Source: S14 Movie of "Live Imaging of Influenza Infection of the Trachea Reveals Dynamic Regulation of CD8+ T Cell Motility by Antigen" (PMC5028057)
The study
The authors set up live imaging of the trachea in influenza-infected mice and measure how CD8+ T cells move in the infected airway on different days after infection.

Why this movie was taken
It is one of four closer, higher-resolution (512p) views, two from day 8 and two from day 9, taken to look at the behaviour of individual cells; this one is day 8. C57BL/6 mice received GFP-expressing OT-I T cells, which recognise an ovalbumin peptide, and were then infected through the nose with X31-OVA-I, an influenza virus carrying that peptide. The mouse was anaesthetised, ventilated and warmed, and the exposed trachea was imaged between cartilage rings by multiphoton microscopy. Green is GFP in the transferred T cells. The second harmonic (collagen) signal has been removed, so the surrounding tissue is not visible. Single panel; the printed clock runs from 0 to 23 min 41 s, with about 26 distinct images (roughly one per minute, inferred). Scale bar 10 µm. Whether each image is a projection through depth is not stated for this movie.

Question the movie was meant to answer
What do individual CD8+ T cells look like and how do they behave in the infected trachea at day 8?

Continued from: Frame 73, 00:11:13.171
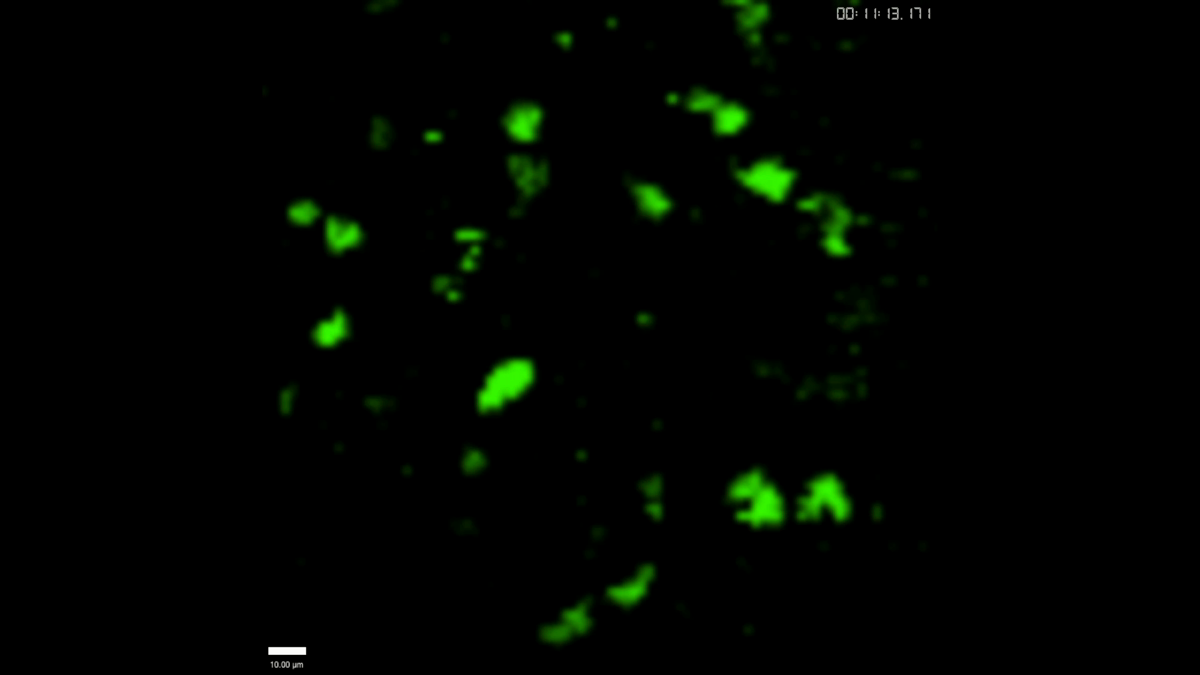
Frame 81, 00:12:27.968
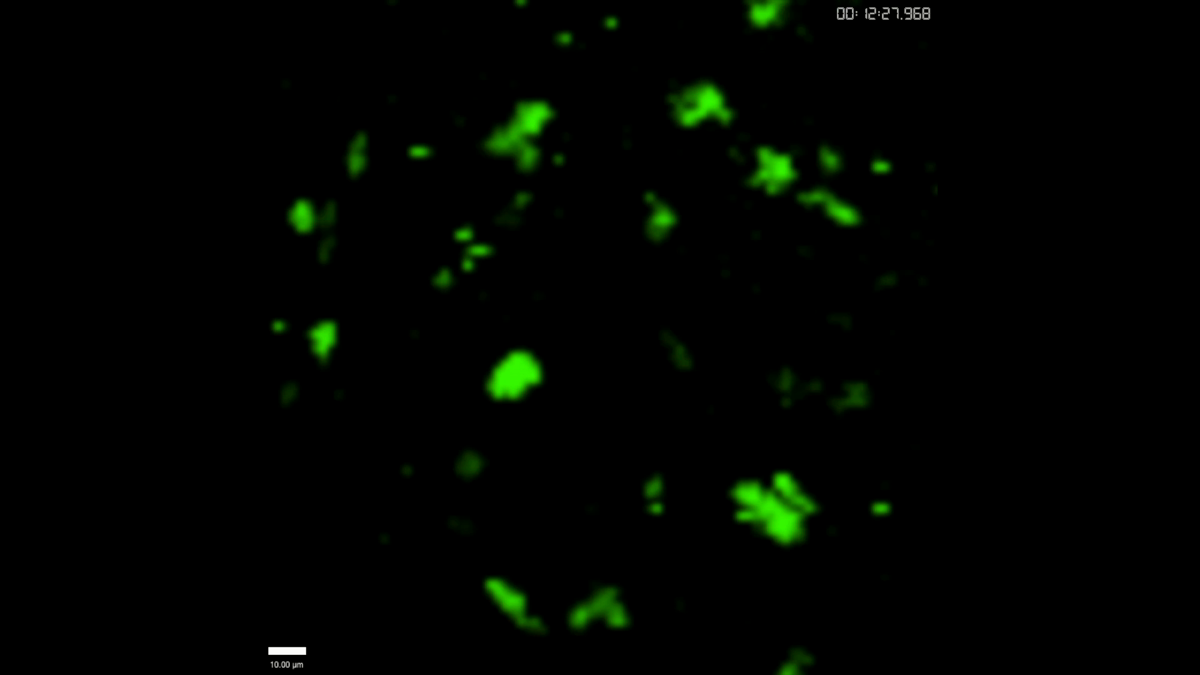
The T cells are pairing again while the tandem crawlers travel on. The branched and forked cells have closed their last 3 µm and formed one mass about 23 µm across, with narrow clefts still marking separate lobes. This is contact or overlap in depth, not fusion, and which lobe belongs to which cell is unclear. Near the upper edge, a compact cell and the dim one below it have likewise become one three-lobed mass.

The tandem leader has sped up to near 14 µm/min and veered, its tail trailing, while its follower advanced near 8 µm/min and split into arms. Their headings now differ, which weakens the case for one shared guidance track. They have also exchanged brightness, probably by changing depth, since overtaking would require about 26 µm/min.

A cell that had crawled about 9 µm in the previous interval to reach the side of a compact, settled one has given way to faint strips, probably by leaving the imaged depth; the settled cell itself holds its place. The large central cell has contracted to about 16 µm, its centre shifting only about 3 µm.

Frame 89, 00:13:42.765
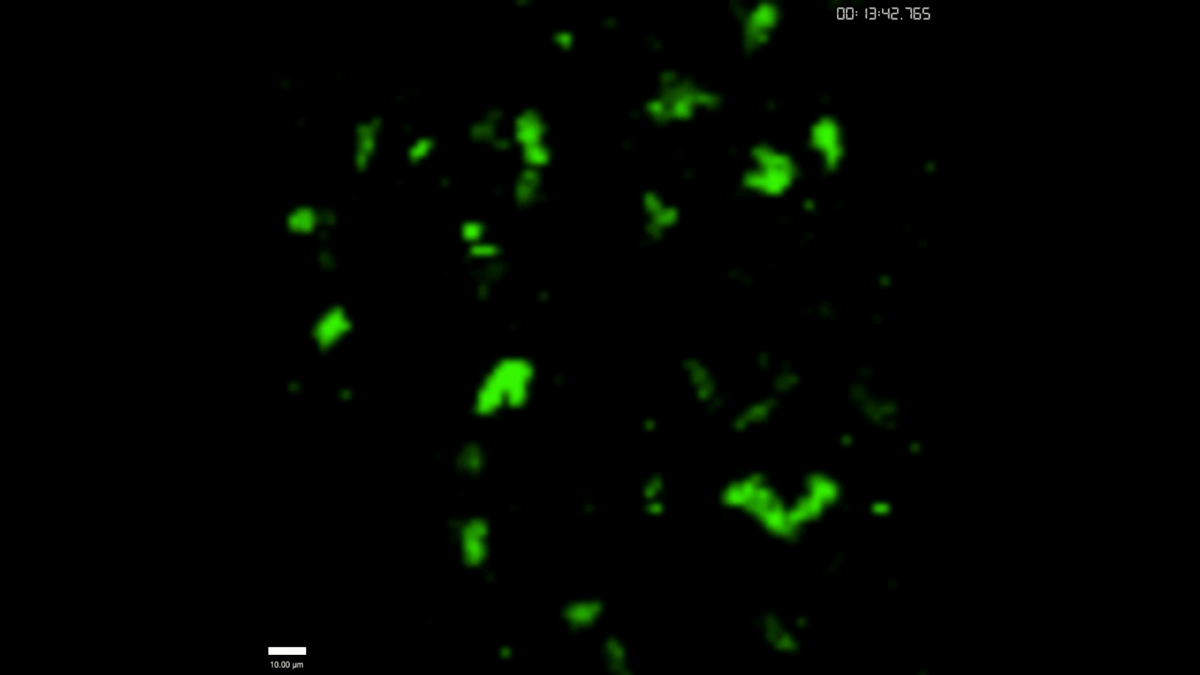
The T cells are beginning to pull out of their latest contacts while a single crawler keeps up a fast run. The branched and forked pair has opened from a compact mass into a V about 30 µm across, joined only at its base. Most simply, the partners are moving apart with one end of each still touching or overlapping, another sign of transient contact. The three-lobed group above has also broken into a bright two-lobed cell and dimmer pieces.

The tandem leader has advanced about 18 µm, near 14–15 µm/min, while its follower has drawn in its arms and slowed to about 4 µm/min. Their growing separation further weakens the shared-track idea.

In the upper right, a bright tailed cell appears as the elongated one disappears. It either crawled at about 14 µm/min or the dim cell nearby rose into the imaged depth. The large central cell has reopened a deep notch between two arms. Its centre has swung back about 4 µm to within 1 µm of where it lay two and a half minutes earlier, so the shift reflects an arm extending and withdrawing, not travel.

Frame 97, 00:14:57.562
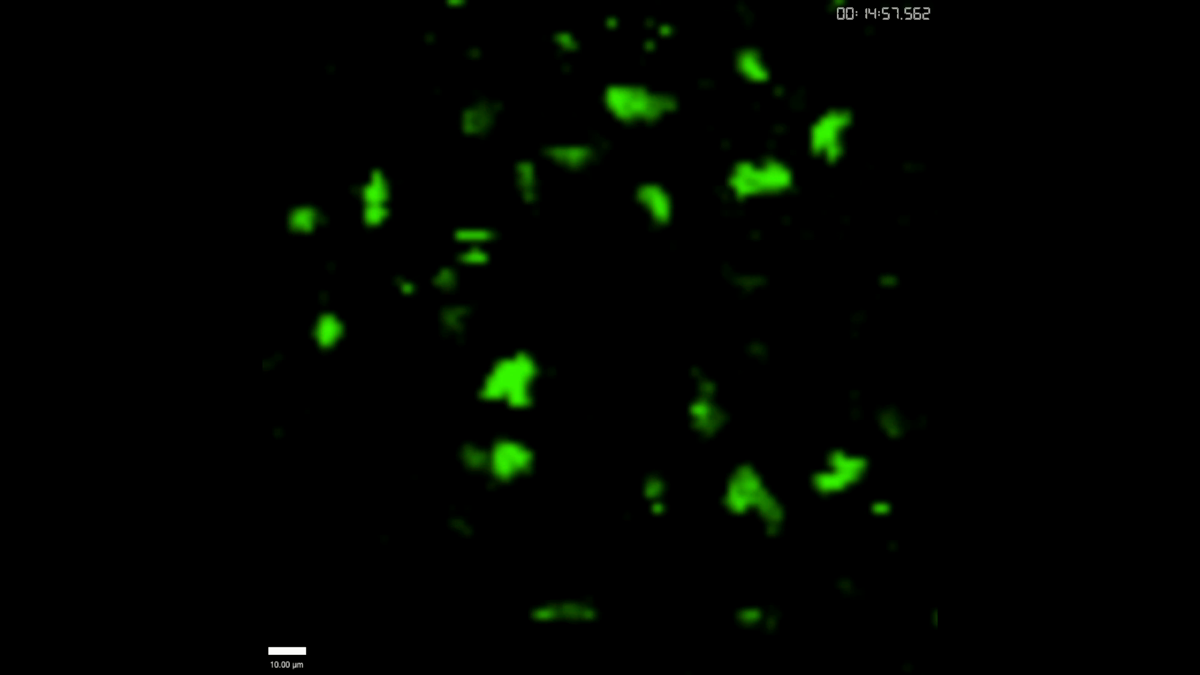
The paired T cells have now separated, while others start running and the anchored ones stay put. The V-shaped pair has broken at its base: one partner has shifted about 10 µm and sits about 11 µm clear, while the other has hardly moved but trails a dim tail toward the lost contact. Their contact lasted between about 1 and 4 min, too brief for stable adhesion.

Near the upper edge, the formerly branched cell, which had crept at about 1–5 µm/min and kept changing lobes for several minutes, has polarised and advanced about 12 µm (near 9 µm/min), broad end leading and a dimmer tail behind. One actin-rich protrusion has probably won over its rivals. The two-lobed cell from the upper group is gone; a tapered cell about 11 µm away may be it.

A bright, rounded cell has appeared below the large central cell, against a dim one, and the tandem leader has vanished from its last site. If they are the same cell it ran about 25 µm at 20 µm/min, faster than any run so far; a loss and an emergence through depth are the alternative, and this interval cannot decide. The central cell has partly refilled its notch without leaving, in line with local probing.

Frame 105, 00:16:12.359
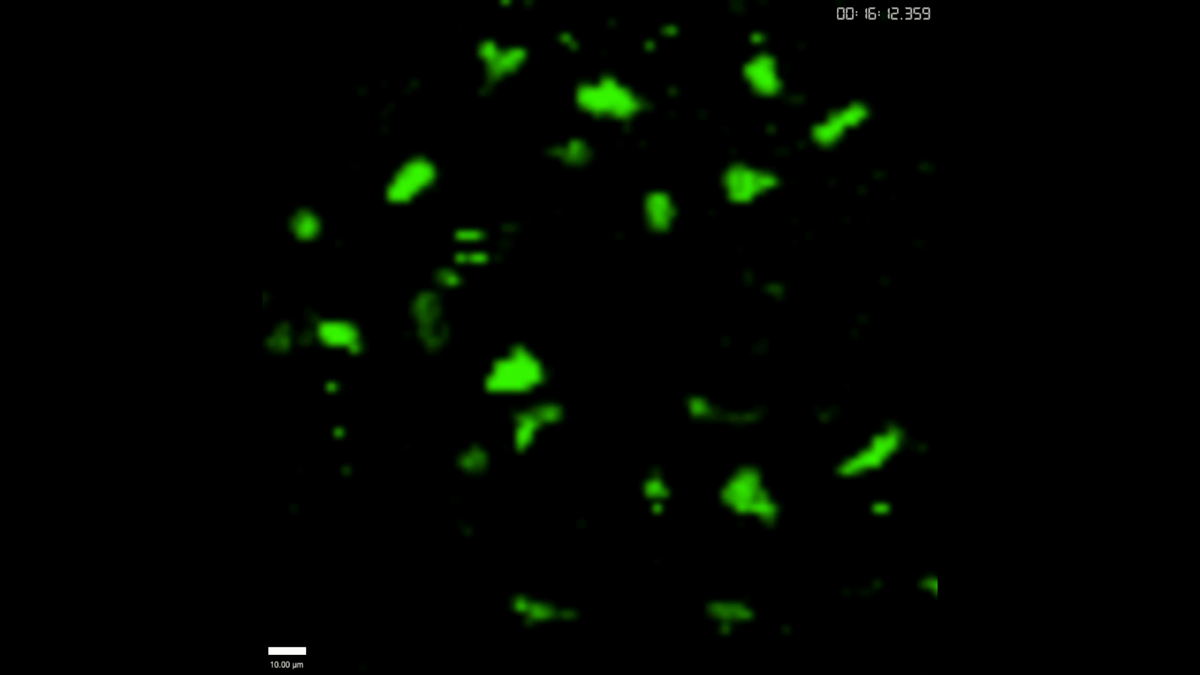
The T cells are now stretching out and running, including some that were recently paired or looked settled. The partner that left the V-shaped pair has straightened from a lobed body into a rod about 20 µm long and shifted roughly 10 µm (near 8 µm/min), widening the gap to about 16 µm. The other stays put and has shortened its tail, as expected if a contracting uropod is drawn in.

The rounded cell below the large central cell has probably become a bent, two-armed body about 11 µm closer to it. The narrow gap that remains gives no evidence of contact. The central cell has filled its notch again with only about 3 µm of displacement, further supporting probing in place.

A two-lobed cell at the side has become one smooth, elongated body about 10 µm away, probably by resolving competing protrusions. A branched cell appearing near the upper edge either rose into the imaged depth or is the vanished dim cell, moving near 13 µm/min.

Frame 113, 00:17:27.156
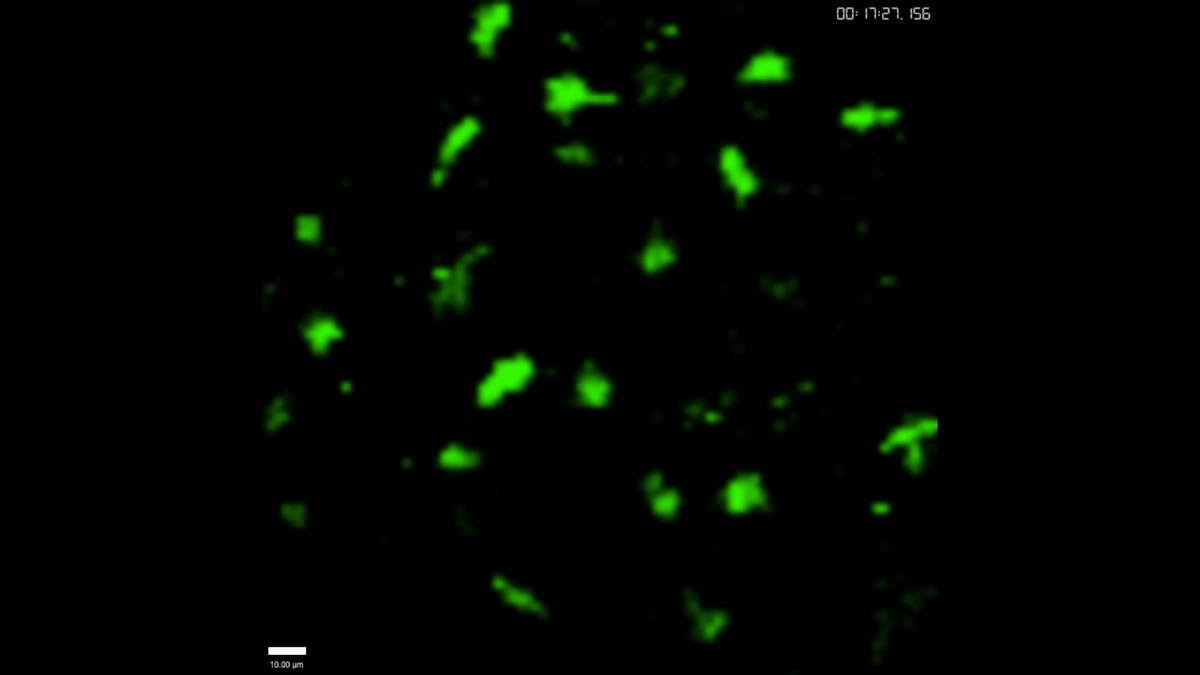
The T cells are in a burst of directed crawling, and several now show clear tails. The lobed cell near the upper edge has advanced about 10 µm (near 8 µm/min), its thin tail reaching back over the ground its body just left, as expected if the uropod still adheres while the front pulls ahead. The smooth, elongated cell has shifted about 16 µm along its own axis (near 13 µm/min), narrowing with a beaded rear, and a mid-field compact cell has moved about 12 µm with a faint tail behind. Settled-looking cells can thus start running within a minute.

The rod that left the V-shaped pair has moved another 12 µm or so and sprouted several arms, perhaps choosing a new direction. Its former partner has withdrawn its tail and rounded up in place.

The two-armed body beside the large central cell is gone; a cell about 18 µm away may be it, or may have emerged from depth. The central cell has lengthened again, displaced only about 3 µm.

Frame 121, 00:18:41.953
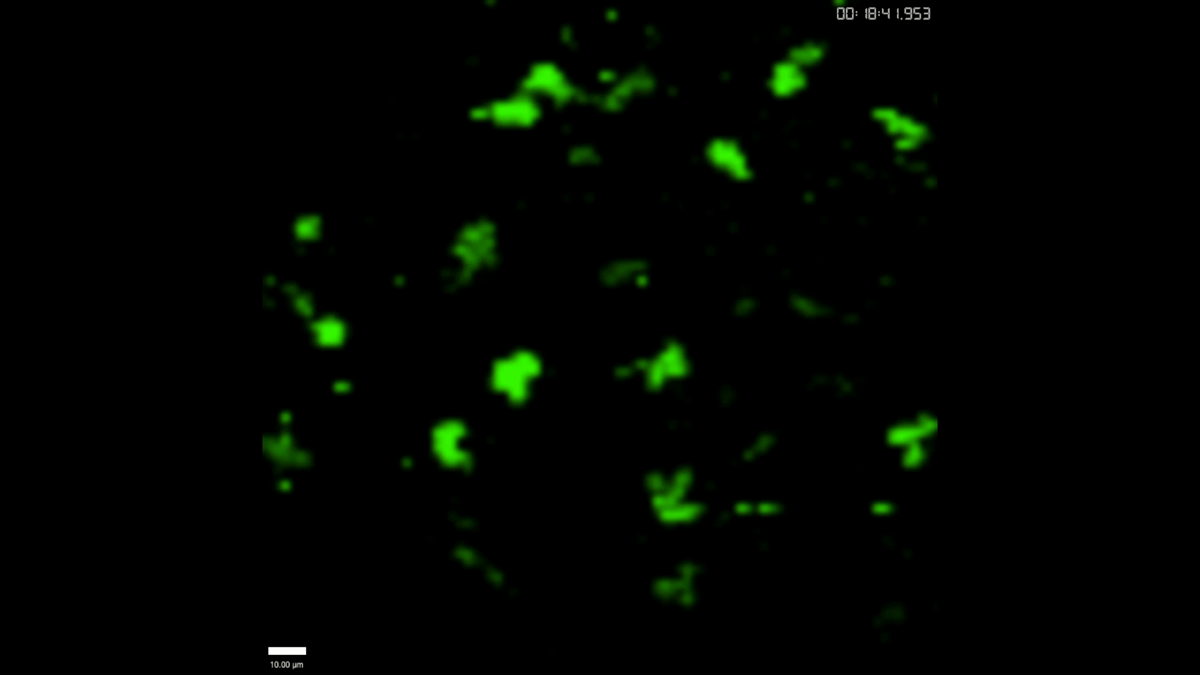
The T cells keep running, and two have now crawled into contact. Near the upper edge, the cell with the thin tail has advanced another 7 µm or so, tail still behind it. The narrow, beaded-rear cell has probably run about 16 µm (near 13 µm/min) to meet it, its tail pointing back to where it came from. Holding speed and heading over two intervals suggests stable front-rear polarity, not random probing. This is touching or overlap in depth; earlier contacts lasted only minutes.

The compact cell beside the large central one is most simply the lobed cell now about 20 µm away, near 16 µm/min, since its beaded tail points back along that path. A mid-field tailed cell has given way to a dim strip, probably by moving in depth.

The rounded former V-pair partner has vanished, leaving specks. It may have left the imaged depth or joined the neighbouring cell, now broader with several arms. The large central cell has changed from an elongated to a three-lobed shape while moving only about 2 µm, still probing in place.

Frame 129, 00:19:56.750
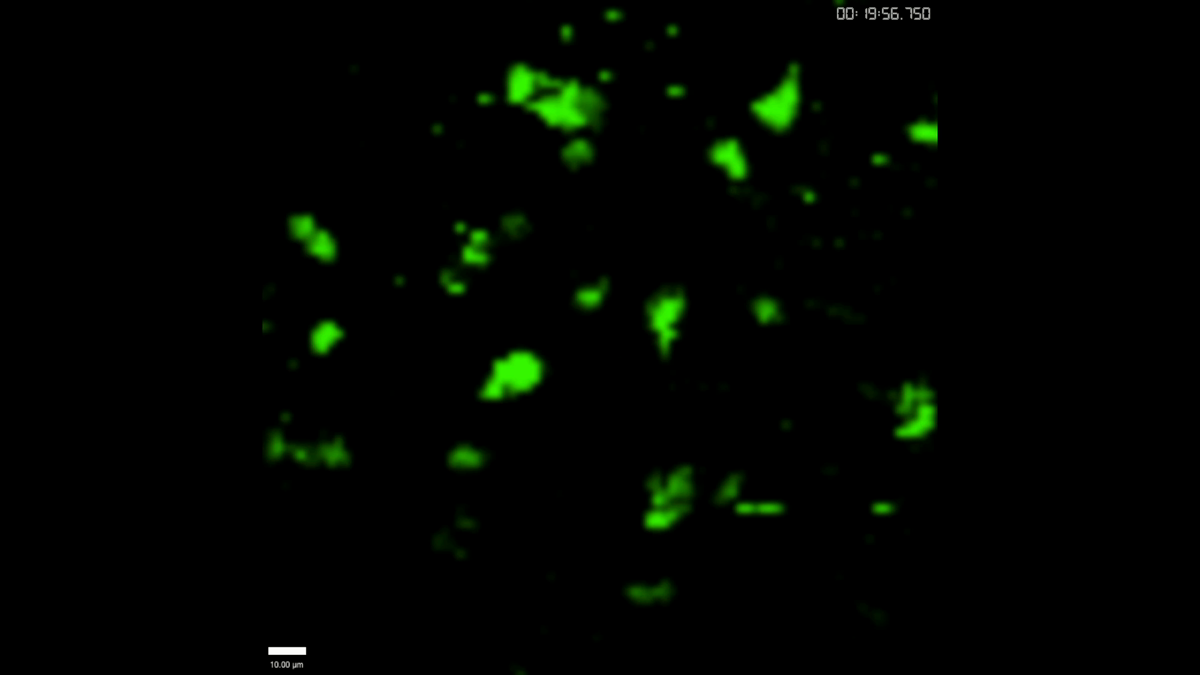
The T cells keep crawling in a polarised way, and one runner has turned while staying polarised. The mid-field cell with the beaded tail has advanced about 13 µm (near 10 µm/min) at roughly a right angle to its last heading. Its tail now points back to its previous site, as if the front was redirected and the uropod followed. A dim cell nearby has probably moved about 10 µm and brightened, also with its tail trailing. In the upper right, a two-lobed cell has become a wedge about 7 µm on, tapering toward its former position.

The upper pair remains joined in a mass about 26 µm across, but its lobes have rearranged and the adjacent dim cell may have been included, so contact continues while the cells keep moving.

One settled compact cell is now two similar lobes, most simply because the vanished dim neighbour reached it (near 13 µm/min), although division cannot be excluded. The large central cell has rounded and put out a short foot without leaving its site.

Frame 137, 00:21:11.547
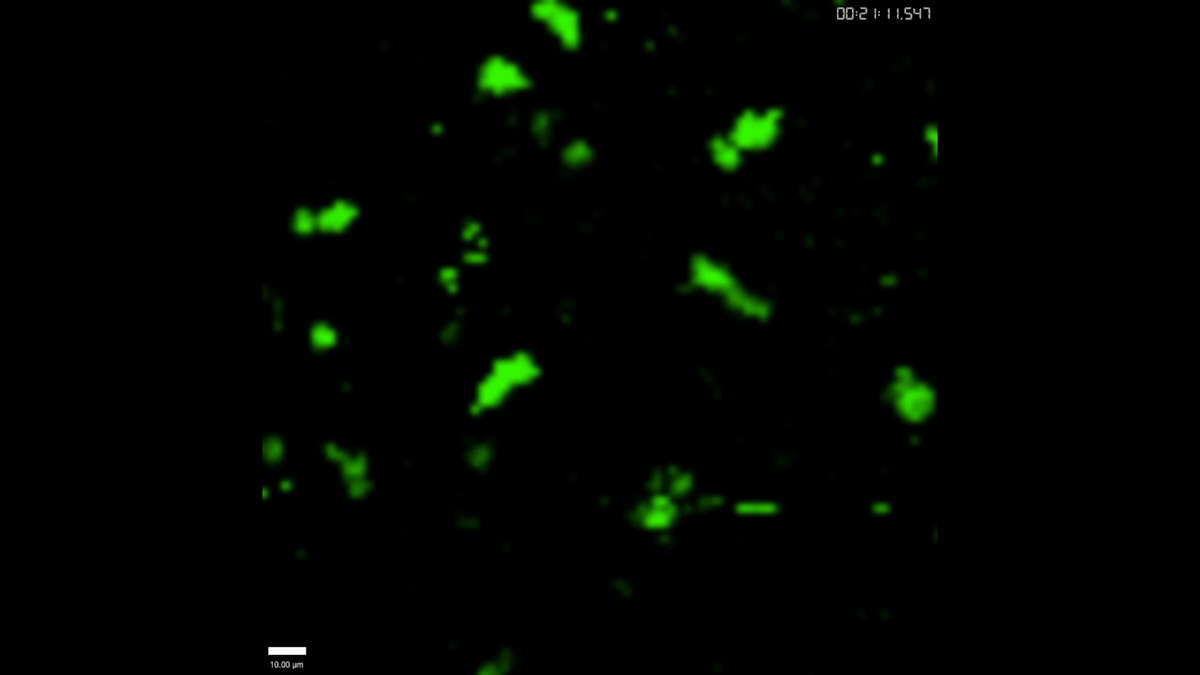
The T cells are breaking one contact and forming others. The upper pair has come apart: one partner has rounded into a short wedge about 5 µm away, and the other is gone from the mass. A bright elongated cell about 21 µm away may be it, at an unusually fast 17 µm/min, or may have newly entered the field. Their contact lasted at most about 4 min, again too brief for stable adhesion.

The wedge-shaped runner has kept its heading for about 9 µm (near 7 µm/min) and now abuts a settled cell. The mid-field runner has most simply moved about 17 µm (near 13 µm/min) and met the dim cell, since the dimmer half of the new 26 µm body lies where that cell was.

In the two-lobed pair, one lobe stays put while the other has shifted about 9 µm around it, favouring a passing cell over division. The large central cell has extended its foot into a broad arm, reaching about 21 µm while remaining at its site.

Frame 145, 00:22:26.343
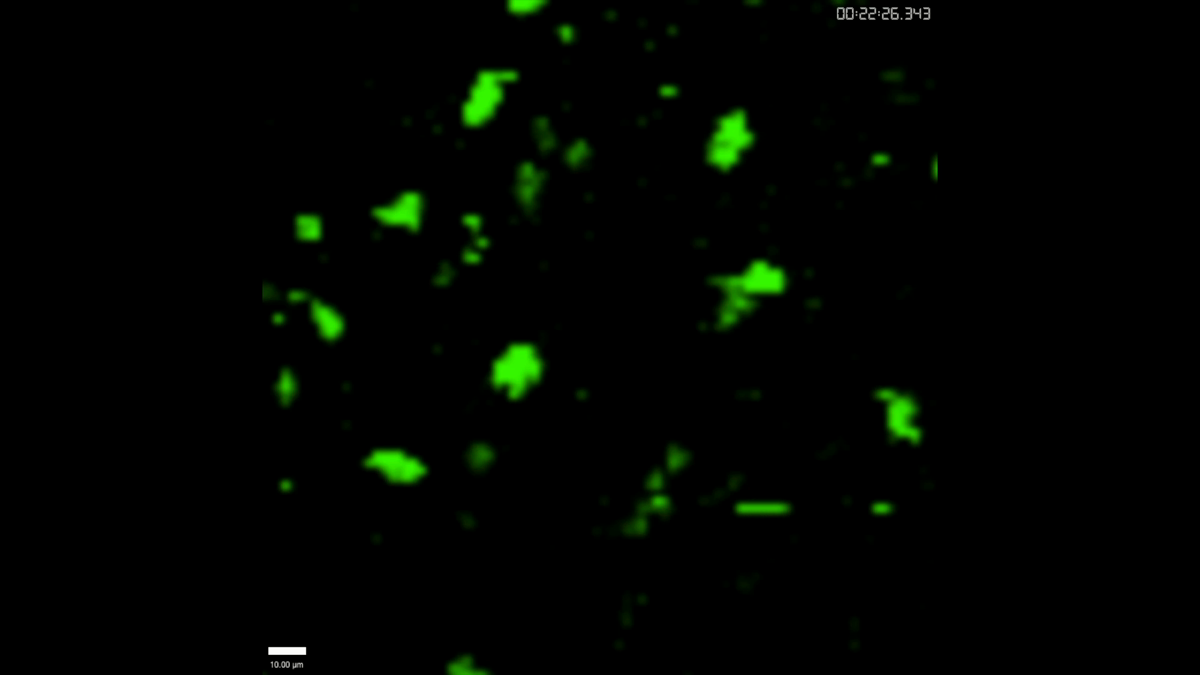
The T cells are breaking off their brief contacts and running on. In the two-lobed pair at the side of the field, the settled cell stays compact while its partner has moved about 17 µm (near 14 µm/min), broad end leading and a taper pointing back to the contact. This departure strengthens the passing-cell reading over division, and the contact lasted at most about 4 min. A second settled compact cell nearby has drawn out a taper while its centre moved only about 4 µm. The bright mid-field partner has likewise shifted about 14 µm, its thin process reaching back to its former site, while the dim one stays near the junction. The upper wedge has advanced about 8 µm and still trails an arm, as expected of a lagging uropod.

The upper-right pair is now a single 17 µm mass, so contact may continue or one cell may have left the imaged depth. A dim lower cell has brightened and stretched to about 17 µm, probably rising in depth as it crawled.

The large central cell has withdrawn its broad arm and rounded to about 16 µm, its centre shifting 4–5 µm, so that arm was another local probe rather than the start of a run.

